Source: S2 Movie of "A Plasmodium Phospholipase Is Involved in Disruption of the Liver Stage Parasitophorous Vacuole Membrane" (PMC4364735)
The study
The authors delete the gene for PbPL, a phospholipase of the rodent malaria parasite Plasmodium berghei, and test what it does in the liver stage. Inside a host cell the parasite lies in a vacuole bounded by the parasitophorous vacuole membrane (PVM).

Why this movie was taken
It is one of three example movies (wild-type, PbPL-knockout, complemented knockout) from a live-imaging assay of the PVM; this one is the knockout (clone KO2). Human HepG2 cells express GFP (green); the parasite expresses cytosolic mCherry (red). An intact PVM keeps host GFP out of the vacuole, so GFP entering it is the readout for PVM rupture. The left panel shows green only, the right panel green and red together. Confocal time-lapse, started around 55 h after infection with sporozoites, at or shortly before the cytomere stage (before separate merozoites, the daughter parasites, have formed). One frame every 10 min, 72 frames, printed clock 0 to 710 min. Scale bar 10 µm.

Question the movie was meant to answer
In a parasite lacking PbPL, how does the parasite develop over these hours, and does host GFP enter the vacuole, and if so when?

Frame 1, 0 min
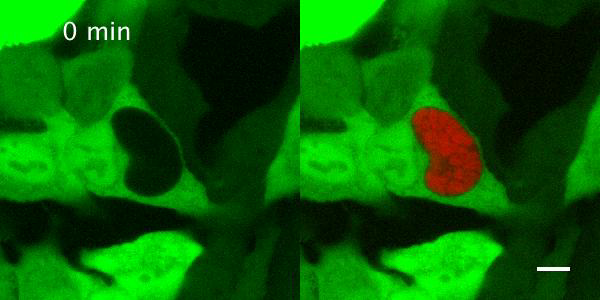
A PbPL-knockout *Plasmodium berghei* parasite is growing inside a HepG2 liver cell, sealed in a vacuole whose membrane, the PVM, separates it from host cytoplasm. From other work, a liver-stage parasite starts as one sporozoite, replicates its DNA many times without dividing to form a multinucleate schizont, then folds its plasma membrane inward (the cytomere stage) and buds off thousands of merozoites. The PVM then has to break down so that they can leave. A phospholipase could help by attacking membrane lipids, and this movie tests how a parasite without PbPL fares.

At present the barrier is holding. Host GFP fills the cytoplasm right up to the vacuole but is excluded from it, leaving a sharply bounded dark compartment that the parasite's mCherry fills almost completely. The parasite is already large, roughly 25 to 30 µm long, and bends around a rounded body that is probably the host nucleus, leaving only a thin rim of host cytoplasm along its outer side. Its mCherry is continuous, with fine dark mottling where nuclei or organelles probably exclude the protein, and a dimmer patch near the concave side. No separate merozoites are visible, which fits a late schizont at or just before cytomere formation.

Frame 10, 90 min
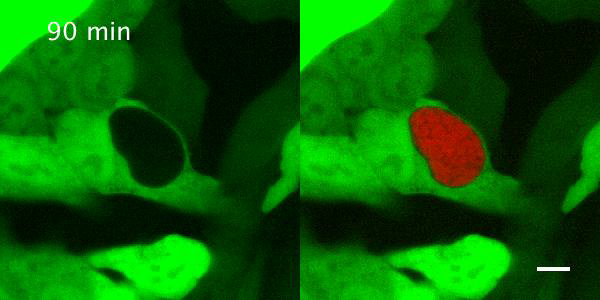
The PVM is still sealed 90 minutes on. GFP remains excluded from the vacuole right up to a sharp edge, although a thin rim of GFP-filled cytoplasm surrounds most of it, so the tracer is on hand to reveal any sizeable breach.

Inside, the parasite has gradually rounded out from a kidney shape to a broader oval. Its indentation beside the probable host nucleus is now only a shallow notch, while its sectional area stays near 370 µm² and its length falls slightly, from about 29 to 28 µm. The parasite is therefore changing shape without visible growth in this optical section, perhaps as the host nucleus or cytoplasm shifts; growth in depth would not show. The dimmer patch near the concave side has faded, and the coarse mottling seen early on has become finer and more even. Nuclei and organelles are probably spreading through the schizont's shared cytoplasm as it prepares to divide. The mCherry is still continuous, without clear cytomere furrows or separate merozoites. An intact PVM is therefore no evidence of a PbPL defect yet, because this parasite has not reached the stage of egress.

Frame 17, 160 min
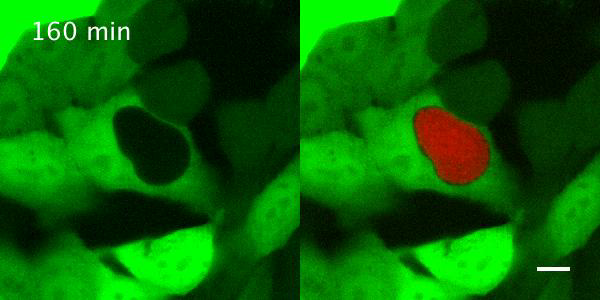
The PbPL-knockout parasite is still sealed in its vacuole, and the PVM now bends under outside pressure without leaking. The weakly GFP-positive cell beside the host rounds up, shows a dark bar across its middle at 130 to 140 min, probably the metaphase plate of chromosomes excluding GFP, and by 160 min has become two rounded cells, lying on either side of where that bar was. This is very likely mitosis. One daughter presses against the infected cell, and the parasite's convex outer flank becomes slightly concave, giving it a waist opposite the older notch. Its outline therefore partly reflects its neighbours; its overall size has hardly changed.

The mCherry has also lost most of its mottling, becoming nearly even from about 140 min. Smaller, more numerous nuclei could do this, as could a slightly different focal plane. No cytomere furrows or merozoites are resolved, so the absence of rupture still says little about PbPL.

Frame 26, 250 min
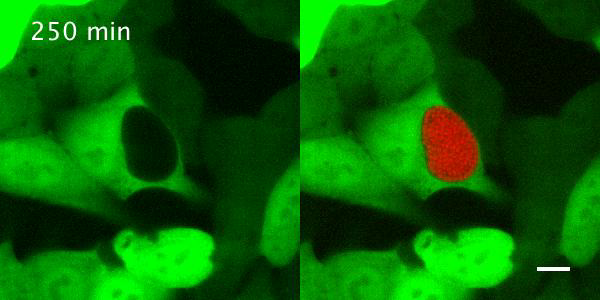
The PbPL-knockout parasite is changing internally behind a sealed PVM, perhaps beginning to segment. Its mCherry, nearly even at 160 min, becomes irregularly mottled again at about 190 min and keeps a finer, higher-contrast texture from 200 min. Plasma membrane folding around many small cytoplasmic units could produce this, but much of the regular grain follows the movie's compression blocks, so the grains cannot be read as merozoites. Distinct cytomere furrows are not seen.

The parasite also becomes smaller in section, by about 15%, mostly after 220 min, while its mCherry brightens by a similar proportion. Bending alone would not concentrate a soluble protein, so the cytoplasm may be condensing or still making mCherry, although a different focal plane could contribute.

GFP remains outside the vacuole, with no sign of entry. In other work PVM rupture was seen only after the plasma membrane had enclosed individual merozoites (PMC3164640), so exclusion becomes informative once this parasite is mature.

The neighbouring daughter cell flattens out again after division, and the parasite loses its waist and relaxes into an oval, supporting external pressure as the cause.

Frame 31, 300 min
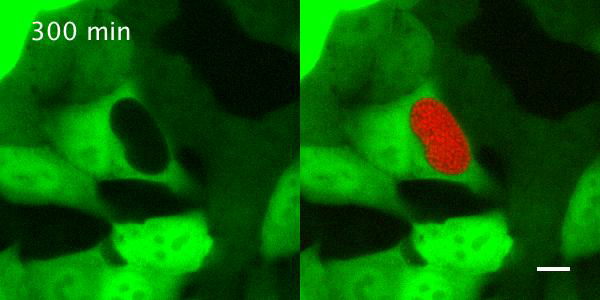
The PVM is still sealed about 160 minutes after the parasite's mCherry lost its mottling. GFP stays outside a sharp boundary, the vacuole interior does not brighten, and the mCherry still fills the compartment without spilling into host cytoplasm. The wild-type and complemented parasites of the companion movies, filmed from the same age, also turn nearly even, at roughly 200 and 240 min, and GFP floods their vacuoles about an hour later, at 260 and 300 min. This knockout made the same visible change earlier, at about 140 min, yet keeps its barrier, so its PVM is now overdue by comparison. A fine mCherry texture persists without resolving into individual merozoites, so failed rupture and unfinished segmentation both remain possible.

The vacuole meanwhile remains deformable. Its section gradually narrows, and a notch deepens at 290 to 300 min on the flank facing the probable host nucleus, returning the parasite to a kidney shape. No dividing neighbour presses there, so the host nucleus or shifting host cytoplasm is a likelier cause, though a tilted optical section could contribute.

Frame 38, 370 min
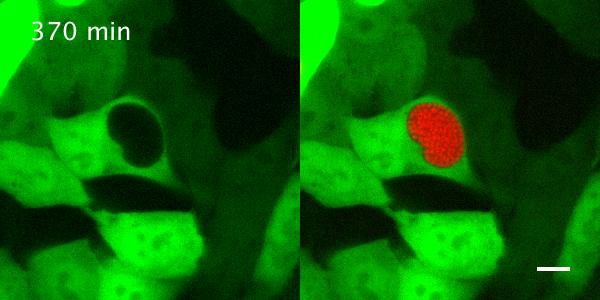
The PVM is still intact about 230 minutes after the parasite's mCherry lost its mottling: host GFP lines the whole vacuole, including its notch, but does not enter it. The PbPL-knockout parasite shows no clear further step toward separate merozoites. Its fine mCherry texture fluctuates without a lasting gain in contrast, and no loose or moving bodies appear, so segmentation cannot be followed at this resolution.

The vacuole gradually shortens from about 26 to 22 µm while broadening slightly, and its sectional area falls by a further tenth as the mCherry brightens a little more. A fixed amount of mCherry in a tighter space would look like this, so slow condensation fits better than loss of contents, though reshaping or rotation could add to it. The notch narrows and sharpens, which fits a broad host nucleus pressing in less well than I suggested; a local fold of the parasite surface is possible.

The host cell remains spread among its neighbours, without rounding up or detaching. In other work detachment of the infected cell begins almost immediately after PVM breakdown (PMC3164640), so a spread host agrees with an intact barrier.

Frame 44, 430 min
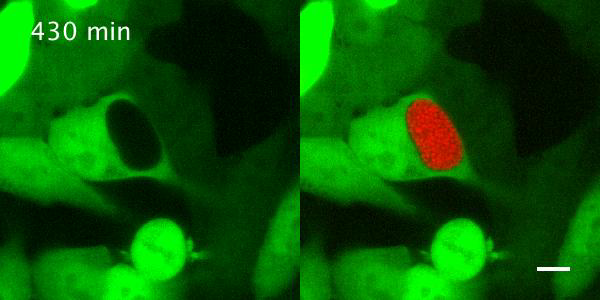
The PVM still holds about 290 minutes after the parasite's mCherry lost its mottling. Host GFP continues to border the vacuole without entering, and the parasite's mCherry stays inside. The PbPL-knockout parasite keeps much the same fine texture, mCherry level and sectional area as at 370 min, so its gradual condensation has paused. Individual merozoites are not separated and none are visibly moving about; the parasite has either stopped short of egress or finished segmenting below the resolution of the movie.

The vacuole loses its notch gradually, shallow by 410 to 420 min and nearly gone at 430 min, as its section lengthens slightly and narrows into a smooth oval. The notch was therefore a reversible deformation or a feature moving out of the optical section, not a lasting furrow of division.

The host cell draws in its pointed corner away from the parasite but stays spread. A bright neighbour loses its visible nucleoli around 410 min, rounds up by 420 min and shows a probable metaphase plate at 430 min. Cells here can therefore still enter mitosis, which argues against general imaging damage explaining the parasite's delay.

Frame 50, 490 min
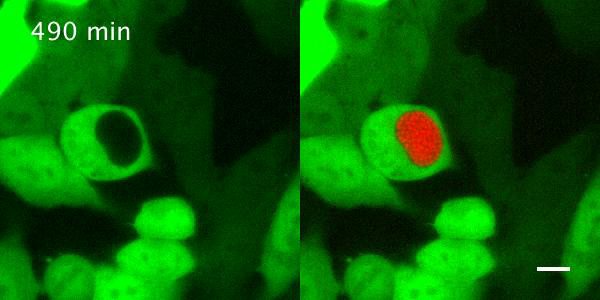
The infected host cell is now rounding up, probably to divide, while the PVM still excludes its GFP about 350 minutes after the parasite's mCherry lost its mottling. Its nucleoli are visible until about 470 min and fade by 480 to 490 min, as expected when a nucleus breaks down at mitotic entry. Its side away from the parasite becomes smooth and convex from about 450 min, and between 480 and 490 min it contracts quickly into a compact body with only a blunt corner left. In other work, infected hepatocytes also round up and detach late in infection, but after PVM rupture (PMC3164640), which has not happened here. A metaphase plate is not yet visible, so loss of adhesion for another reason remains possible.

The vacuole's section shortens from about 24 to 18 µm, mostly in the last 10 minutes, and a shallow notch comes and goes. As mCherry stays inside, reshaping or tilting with the host is likelier than loss of contents. No merozoites are released.

The bright neighbour divides by 460 min, confirming the mitosis, and another rounds up and shows a probable metaphase plate at 480 min, so rounding and division are common in this culture.

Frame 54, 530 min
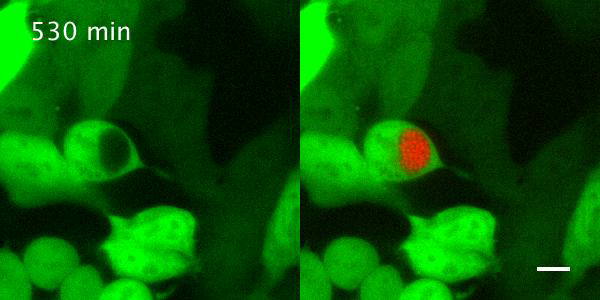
The infected host cell is in mitosis, and the PVM shows no clear breach about 390 minutes after the parasite's mCherry lost its mottling. A dark band crosses the rounded host cytoplasm beside the vacuole at 500 min, is sharpest at 510 min between two brighter zones, and is still visible at 520 min. It very probably marks the metaphase plate, whose chromosomes exclude GFP, just as in the dividing neighbours. The parasite fills one side of the cell, yet the host can still line up its chromosomes next to it. By 530 min a thin strand trails from the host's remaining corner, probably a retraction fibre of the kind that tethers mitotic cells to the substrate.

The vacuole's section shrinks steadily from about 18 to 14 µm, its edge softens away from the thin rim, and GFP inside it rises from about a sixth to under a third of the surrounding cytoplasm. The mCherry dims slightly over the same minutes, so a rounding host lifting the vacuole partly out of the optical section explains both better than leakage. Wild-type rupture looks different: in the companion movie GFP inside reaches about three-quarters of the surrounding level within 10 to 20 minutes and the merozoites scatter.

The neighbour in metaphase divides by about 520 min, while the bright daughters respread and regain nucleoli.

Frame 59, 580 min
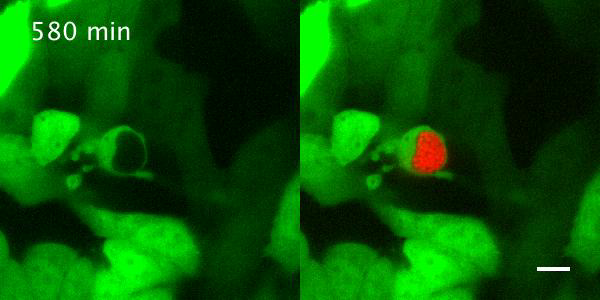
The infected host cell is dividing, and the PVM still excludes GFP about 440 minutes after the parasite's mCherry lost its mottling. The host stays rounded until 560 min, turns lobed and knobbly at 570 min, and by 580 min has become a large GFP-filled body and a separate body enclosing the parasite, with several small blebs between them. Coming 60 to 70 minutes after a clear plate, this is very probably cytokinesis. Blebbing is frequent then and relieves pressure as the contractile ring tightens (PMC6933522). Blebs also occur in apoptosis, but both bodies keep their GFP, so neither has lysed. The parasite appears to pass whole into one of them.

The vacuole stretches into a waisted shape at 560 to 570 min as the host constricts, then rounds up within a thin GFP rim, so the PVM bends strongly without giving way. The GFP haze inside peaks at about a third of the cytoplasm at 540 to 560 min, when the mCherry is dimmest, and has largely cleared by 580 min as the mCherry brightens. A real leak would not reverse like this, so the haze was mostly out-of-focus host cytoplasm. In other work, merozoites leave in host-derived merosomes after PVM rupture; here the blebs and the other body carry no visible mCherry, so the parasite has not been released.

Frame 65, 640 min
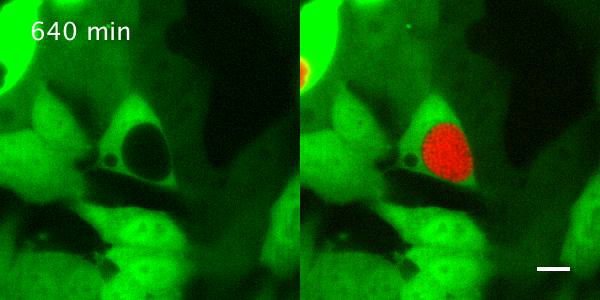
The infected HepG2 cell has divided and its daughters are respreading, one of them carrying the whole parasite. Between 580 and 590 min most blebs disappear; the large GFP body and the parasite-containing body then flatten as two cells, joined by a narrowing neck until about 610 to 620 min, and regain pointed corners by 640 min. Return to spread, GFP-filled cells rules out the host death or detachment that rounding alone could have meant. The large vacuole therefore did not stop the host cell cycle.

The PVM has survived this deformation. About 500 minutes after the parasite's mCherry lost its mottling, GFP inside is back to the low level seen before mitosis, and the mCherry stays in one compact body. The vacuole's section recovers from about 14 to 19 µm long, and its area to nearly nine-tenths of that at 480 min, so the shrinkage was mainly reshaping and focal plane. A host still able to divide and adhere fits the absence of rupture.

A few small dark compartments without mCherry appear beside the cleavage side of this daughter at 590 to 600 min, and one of about 4 µm remains. It is probably a host vacuole, perhaps formed as the blebs were drawn in.

A second mCherry-labelled body comes into view from 600 min inside the very bright neighbour. It is darker than its host in GFP, so it is probably another parasite in a closed vacuole, though that host is too bright to judge leakage.

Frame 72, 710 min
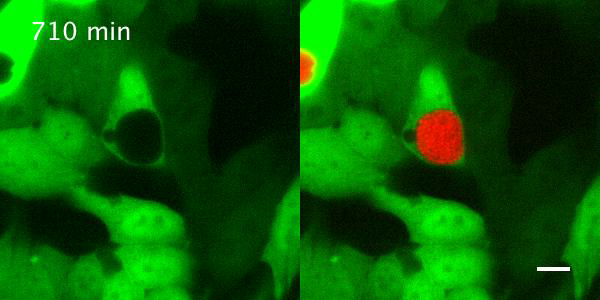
The PbPL-knockout parasite ends the movie still sealed in its vacuole, about 570 minutes after its mCherry lost its mottling and roughly 67 h after infection. Host GFP surrounds the PVM, as a very thin rim in places, without entering, so no breach large enough to pass GFP is visible. In the companion movies the wild-type and complemented vacuoles admitted GFP at 260 and 300 min, about an hour after the same loss of mottling, and their merozoites then scattered. The barrier here has outlasted both by more than 400 min. That fits a role for PbPL in PVM breakdown, but these are single example parasites, and a stalled or slow knockout could look similar: its mCherry texture is no more clearly divided than earlier, and merozoites were never resolved.

The host daughter gradually draws in its flank beside the small mCherry-free vacuole, which comes to lie against the PVM by about 680 to 690 min. Its cytoplasm narrows into a cone as the parasite's section rounds slightly, from about 19 to 18 µm long, with little change in area. The cell remains attached and GFP-filled, so it shows no sign of the detachment expected after rupture. The parasite in the very bright neighbour is larger in view by the end and still darker than its host in GFP.

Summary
The liver-stage parasite grows as one multinucleate cell inside a vacuole, then divides into merozoites, which normally leave after the PVM breaks. In this PbPL-knockout parasite, the PVM excludes host GFP from 0 to 710 min. The parasite's mCherry is continuous and mottled at first, nearly even at 140-160 min, and finely textured from about 200 min. The texture could reflect membrane folding around many small cytoplasmic units, but compression shapes much of it, and it does not become clearer later. No merozoite is seen separate, free or moving. The parasite's section shrinks and its mCherry brightens, mostly between 220 and 370 min.

The vacuole deforms with its neighbours and its own host without leaking. The host rounds up from about 450 min, shows a probable metaphase plate at 500-520 min, blebs and splits at 570-580 min, and respreads as two cells. One daughter keeps the whole parasite. GFP inside the vacuole seems to rise to about a third of the cytoplasm at 540-560 min and falls again by 590 min, while the mCherry dims and recovers, so this was out-of-focus host cytoplasm rather than entry.

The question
The movie answers clearly for GFP entry in this parasite and only partly for development. No lasting GFP entry occurs in 710 min; the frames at 0, 250, 430 and 710 min show a dark, sharp-edged vacuole. The companion movies, filmed from the same age, show what rupture looks like: GFP floods the wild-type vacuole at 260 min and the complemented one at 300 min, each about an hour after the mCherry mottling fades, and the merozoites then scatter. The knockout loses its mottling at 140 min and holds its barrier for another 570 min. In other work, PVM rupture follows completed merozoite formation (PMC3164640), and finished merozoites are not resolved here, so this movie cannot separate failed rupture of a mature parasite from stalled or slow maturation. Rescue in the complemented parasite supports PbPL as the cause, but with one example of each genotype.

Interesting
1. The infected host divides (450-640 min), and the PVM survives. A late parasite therefore need not block the host cell cycle, and its vacuole can pass whole to one daughter. The plate, the split and the respreading make me confident. In the two control movies rupture came at 260-300 min, so a knockout may simply give its host more time to divide. Counting host divisions against time after infection in all three genotypes, with labelled host histone, would test this.

2. The parasite's section does not grow; it falls from about 370 to 200 µm² (29 to 18 µm long), while its mCherry brightens by about 40%. The wild-type section grows slightly before rupture and its mCherry does not brighten. The knockout's cytoplasm may condense, which could indicate stalling, or it may round up in depth as its host narrows. The change is clear, but the cause is uncertain. Z-stacks would measure volume, and labelled parasite plasma membrane and nuclei would show whether segmentation finishes.

3. A host compartment without mCherry, about 4 µm wide, appears after division on the cleavage side and lies against the PVM by about 680-690 min. It could be an endolysosome attacking a lingering vacuole, or a vacuole left by the blebbing. Contact is apparent, but function is a guess. LAMP1 and LC3 reporters would distinguish these.

